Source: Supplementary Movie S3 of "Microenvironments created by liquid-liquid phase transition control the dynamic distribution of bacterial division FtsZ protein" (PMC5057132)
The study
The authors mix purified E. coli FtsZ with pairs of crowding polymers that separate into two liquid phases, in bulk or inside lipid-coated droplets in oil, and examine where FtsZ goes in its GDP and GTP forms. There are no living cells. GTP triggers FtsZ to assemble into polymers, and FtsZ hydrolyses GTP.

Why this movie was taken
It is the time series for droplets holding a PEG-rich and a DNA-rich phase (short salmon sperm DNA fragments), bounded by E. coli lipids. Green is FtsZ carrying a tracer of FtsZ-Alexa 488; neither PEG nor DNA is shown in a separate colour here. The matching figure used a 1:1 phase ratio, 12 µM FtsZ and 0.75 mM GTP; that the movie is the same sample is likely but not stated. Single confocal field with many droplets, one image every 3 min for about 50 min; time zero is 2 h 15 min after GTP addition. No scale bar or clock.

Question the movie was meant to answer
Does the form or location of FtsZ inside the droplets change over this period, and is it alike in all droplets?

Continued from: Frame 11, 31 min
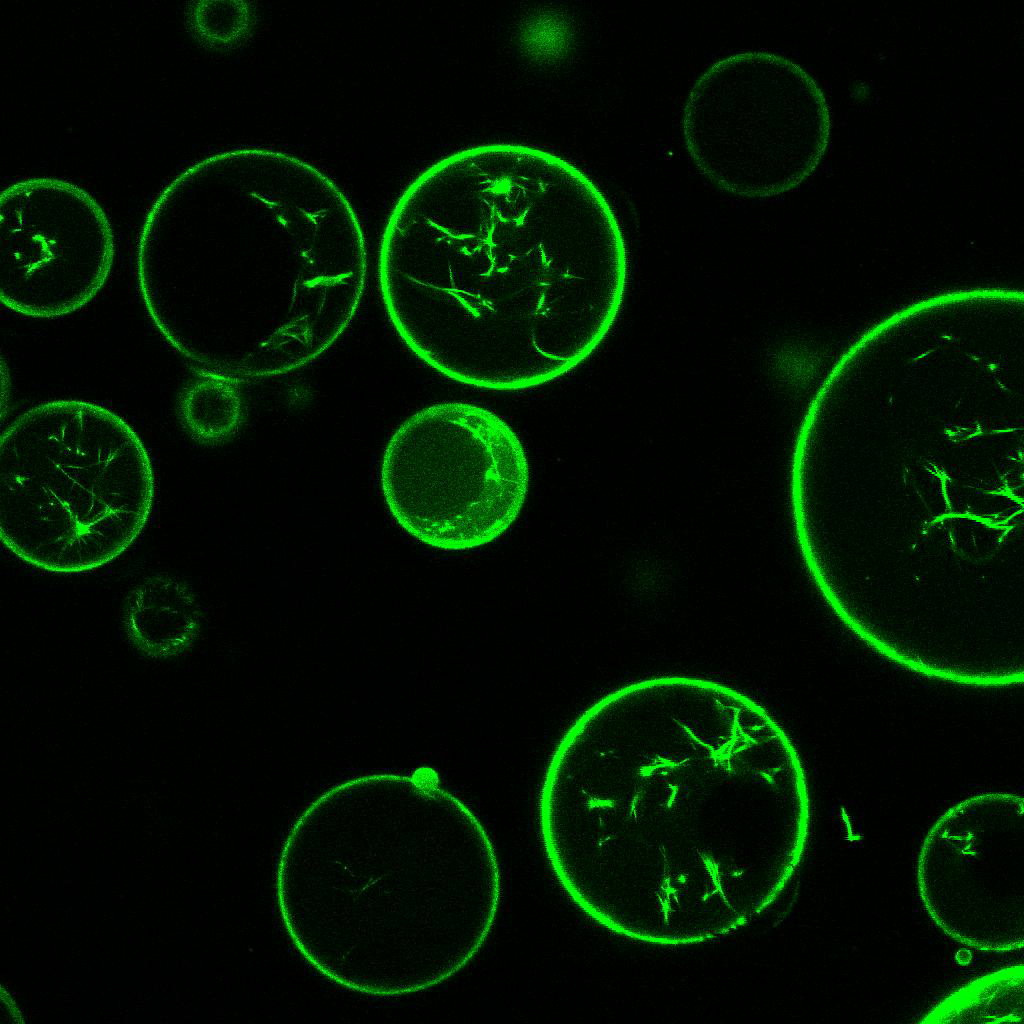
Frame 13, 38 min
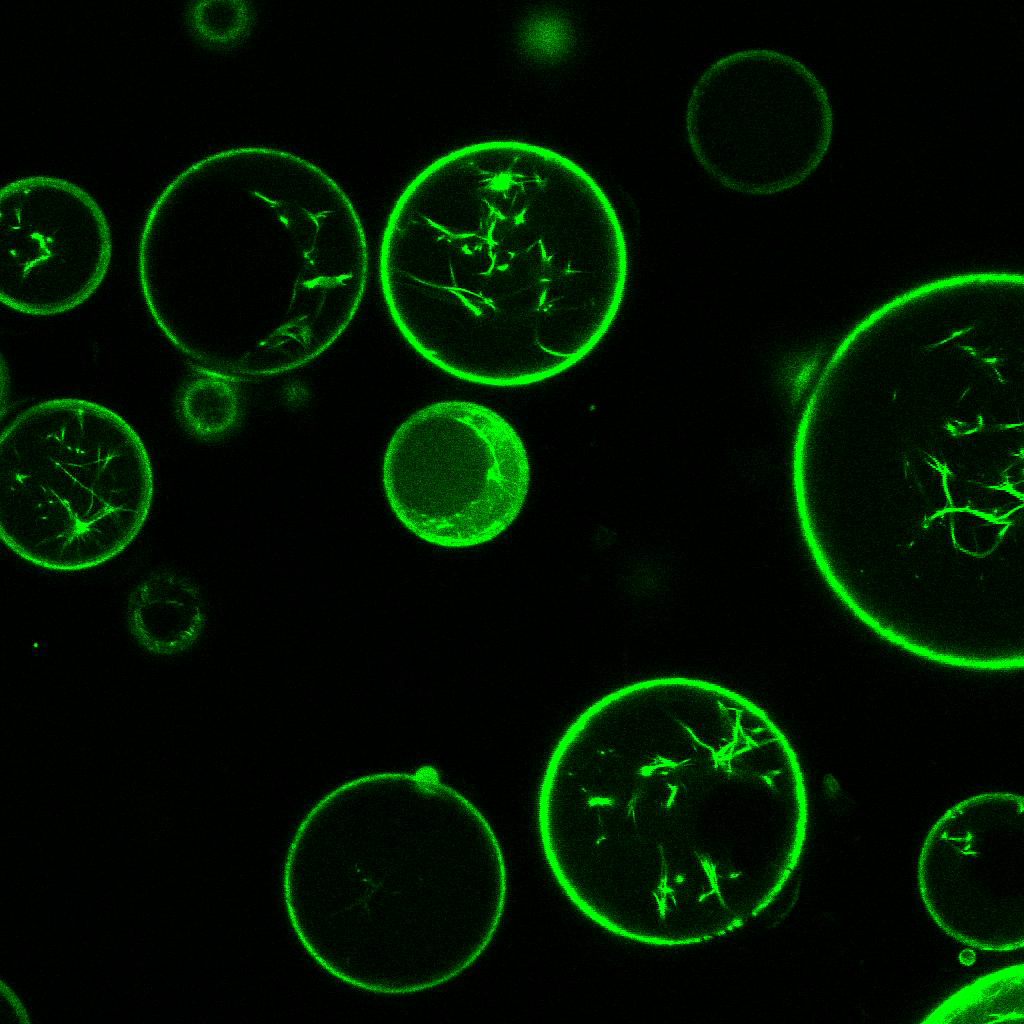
FtsZ networks in most droplets remain intact, almost three hours after GTP addition. The star and branches in the upper central droplet, the upper-left crescent and the clusters in the lower central droplet are nearly unchanged.

The small central droplet and the lower-right corner droplet are the exceptions. In the former, diffuse FtsZ rises by a further fifth in each phase while the bundles stand out less and the outline stays the same. In the latter, the lumen brightens by about a third around bundles that are still visible. Both fit gradual disassembly into the same solution.

The large right droplet shifts between 31 and 34 min, then rests. Its bundles move roughly the same way but only about a third as far as the rim, keeping their arrangement while the loop sharpens. A droplet rolling on a surface and cut below its widest level would give this offset, so it does not show that the network is free of the lipid boundary, though slippage remains possible.

In the lower-left droplet, a long, thin bundle at 34 min gives way to a faint branched cluster at 38 min. Sparse bundles moving through the section explain this best, but local remodelling remains possible.

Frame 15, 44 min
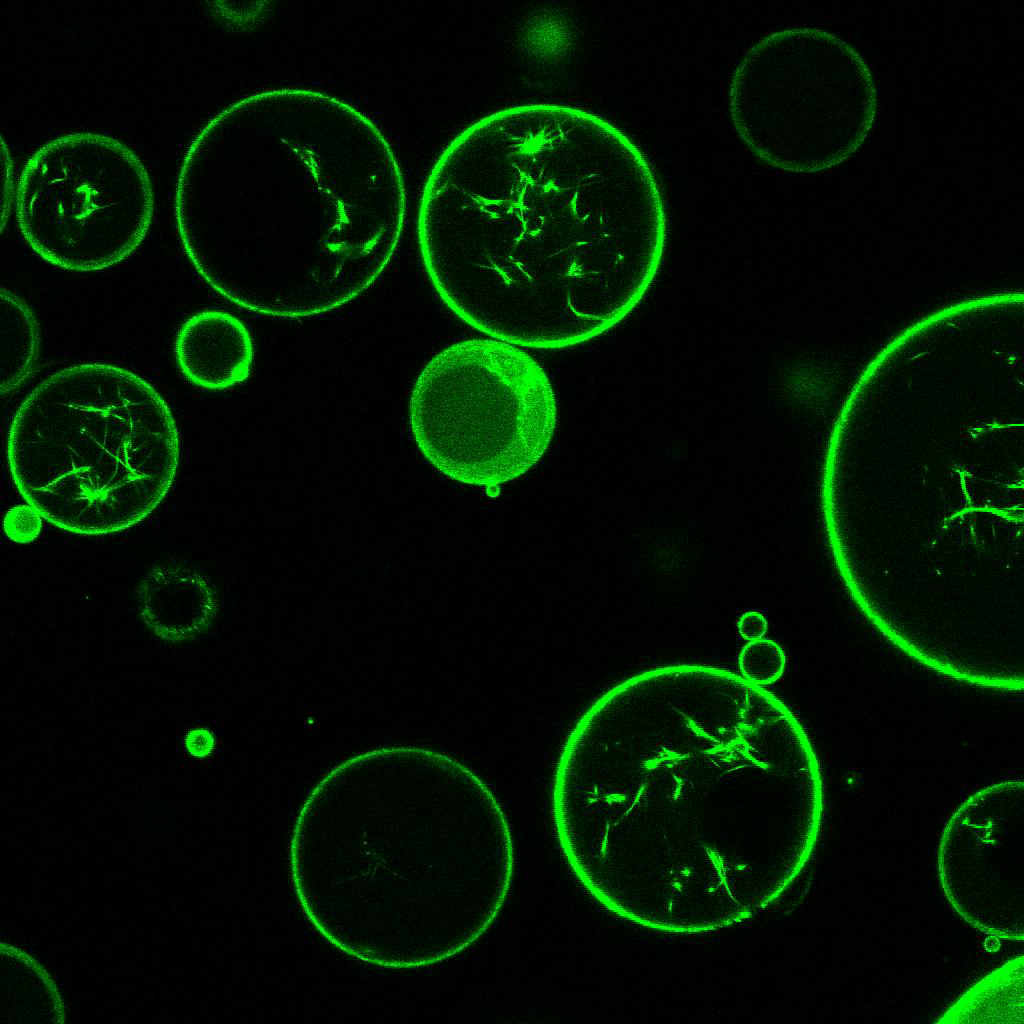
FtsZ remains bundled in most droplets almost three hours after GTP addition, and their apparent changes again follow droplet movement rather than assembly. Networks hold until 41 min; by 44 min the droplets have shifted by different amounts, as in an uneven flow of the oil. The upper central droplet keeps its star and the curved bundle reaching the rim, while its long lower branches are replaced by shorter pieces. The loop in the large right droplet leaves the section, but the main branch beside it remains, so turning explains this better than disassembly.

In the small central droplet, diffuse FtsZ is another fifth brighter in the crescent and the bundles have blurred into it, so disassembly continues. The corner droplet's visible part is now evenly filled, although its bundles may partly have left the field. FtsZ still keeps its phase preference: in the upper-left droplet, bundles trace a tighter arc along the dark phase, and in the lower central one they skirt its upper edge, consistent with FtsZ gathering at the interface.

The small central droplet now touches the upper central one without visible mixing, as expected if the lipid layers resist fusion. The upper-right droplet still has only a rim.

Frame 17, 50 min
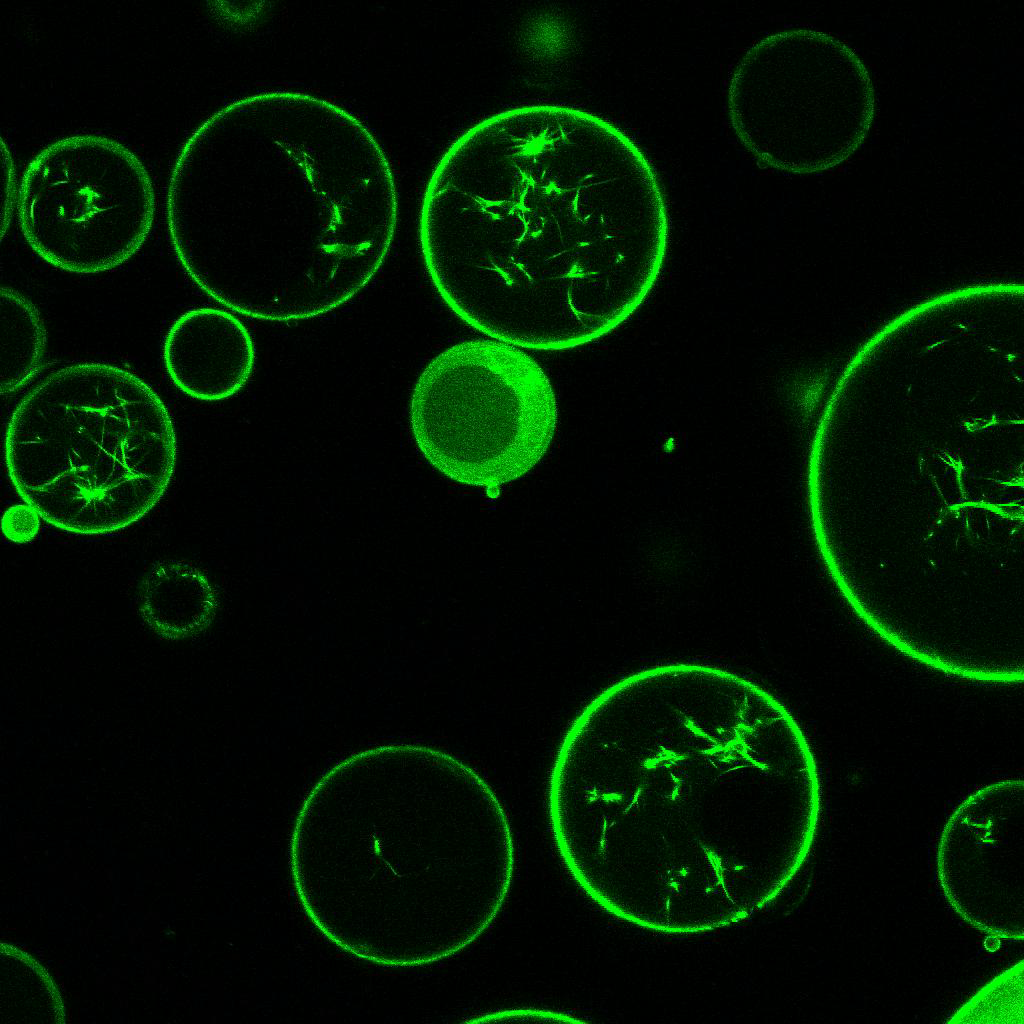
FtsZ is still bundled in most droplets just over three hours after GTP addition. The star in the upper central droplet, the arc in the upper-left one and the clusters in the lower central one keep almost every branch. The large right droplet moves at 47 min and its network follows about half as far, as in a droplet that rolls. There, neither FtsZ's form nor its phase preference has changed over 50 minutes, so the bundles probably last through crowding plus slowed GTP use or subunit loss.

The small central droplet has changed form. Its last fine bundles blur at 47 min and are mostly gone from this section by 50 min, leaving a nearly uniform crescent. Diffuse FtsZ is now about four times its level at 0 min in both phases, in an almost unchanged outline. Local disassembly explains this better than bundles leaving the section. The crescent stays just over twice as bright as the dimmer phase, so FtsZ favours the same phase without bundles. The corner droplet is evenly filled too.

In the lower-left droplet, a faint cluster gives way to one bent bundle, while the upper-right one stays unbundled. Several tiny droplets vanish by 47 min, probably by drifting out of the section, though fusion cannot be excluded.

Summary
Inside lipid-bounded droplets holding two crowded phases, FtsZ binds GTP, forms filaments and gathers into visible bundles, probably pressed together by crowding. Hydrolysis to GDP should eventually dissolve them. In most droplets bundles lasted from 2 h 15 min to 3 h 5 min after GTP addition, so subunit loss or GTP use is probably slow there; bundles in concentrated PEG also resisted depolymerisation in bulk over the interval tested (PMC4752323). FtsZ avoided one rounded phase, with bundles skirting its edge, and lined the lipid boundary. Networks were nearly static from 9 to 28 min; jumps at 9, 31 and 44 min mostly followed droplets that moved and rolled.

Two droplets changed form. In the small central one, diffuse FtsZ rose steadily about fourfold while bundles thinned, in an almost unchanged outline. In the corner droplet at the lower right, the lumen rose about sixfold, already rising from 9 to 28 min while droplets were still. Most large neighbours changed little, so release of FtsZ by disassembly explains this best.

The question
Partly answered. In most droplets neither FtsZ's form nor its location changes: bundles persist beside the excluding phase and at the rim at 0, 22 and 50 min. Droplets are not alike. The small central and corner droplets go from bundles to mainly diffuse FtsZ. In the small central one the crescent stays 2.1 to 2.4 times as bright as the dimmer phase, so its phase preference outlasts the bundles.

A height scan of the same field, matching the last frames (Supplementary Movie S4), tests what one plane could not. The upper-right droplet has no lumen bundles at any height, only a rim. The lower-left one has sparse bundles spread over many heights. The corner droplet's visible part is evenly filled at every level that cuts its lumen. The small central one is mostly diffuse but keeps blurred bundles on one side of the movie plane, so its disassembly is incomplete. The scan's legend also calls depolymerisation variable among droplets after about 3 h. Without a phase marker or GTP measurement, the movie cannot name the preferred phase or establish why droplets differ.

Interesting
1. Disassembly is local in time. Two droplets of very different size lose bundles while neighbours keep theirs; in PEG/dextran, Movie S1 shows many droplets dissolving within about an hour of GTP addition. Each droplet may exhaust its own GTP or hold a different FtsZ, GTP or polymer content. Fairly confident for the pattern, low for the cause. Test by varying GTP or adding a regenerating system.

2. The rim probably does not need bundles. It fades into the lumen signal in this section of the small central droplet, but the upper-right droplet has a rim and no bundles, and bright rims outlast bundles in Movie S1. Moderate confidence; filaments too thin to see could still line the boundary. Test with FtsZ-GDP, an assembly-defective mutant, a lipid dye and bleaching recovery.

3. Bundles curve along the excluding phase, in the upper-left and lower central droplets, and line the phase boundary in Movie S1 too. The interface may capture or bend them. Moderate confidence in the alignment, low in the cause. Test by labelling PEG or DNA, imaging in three dimensions and varying interfacial tension.

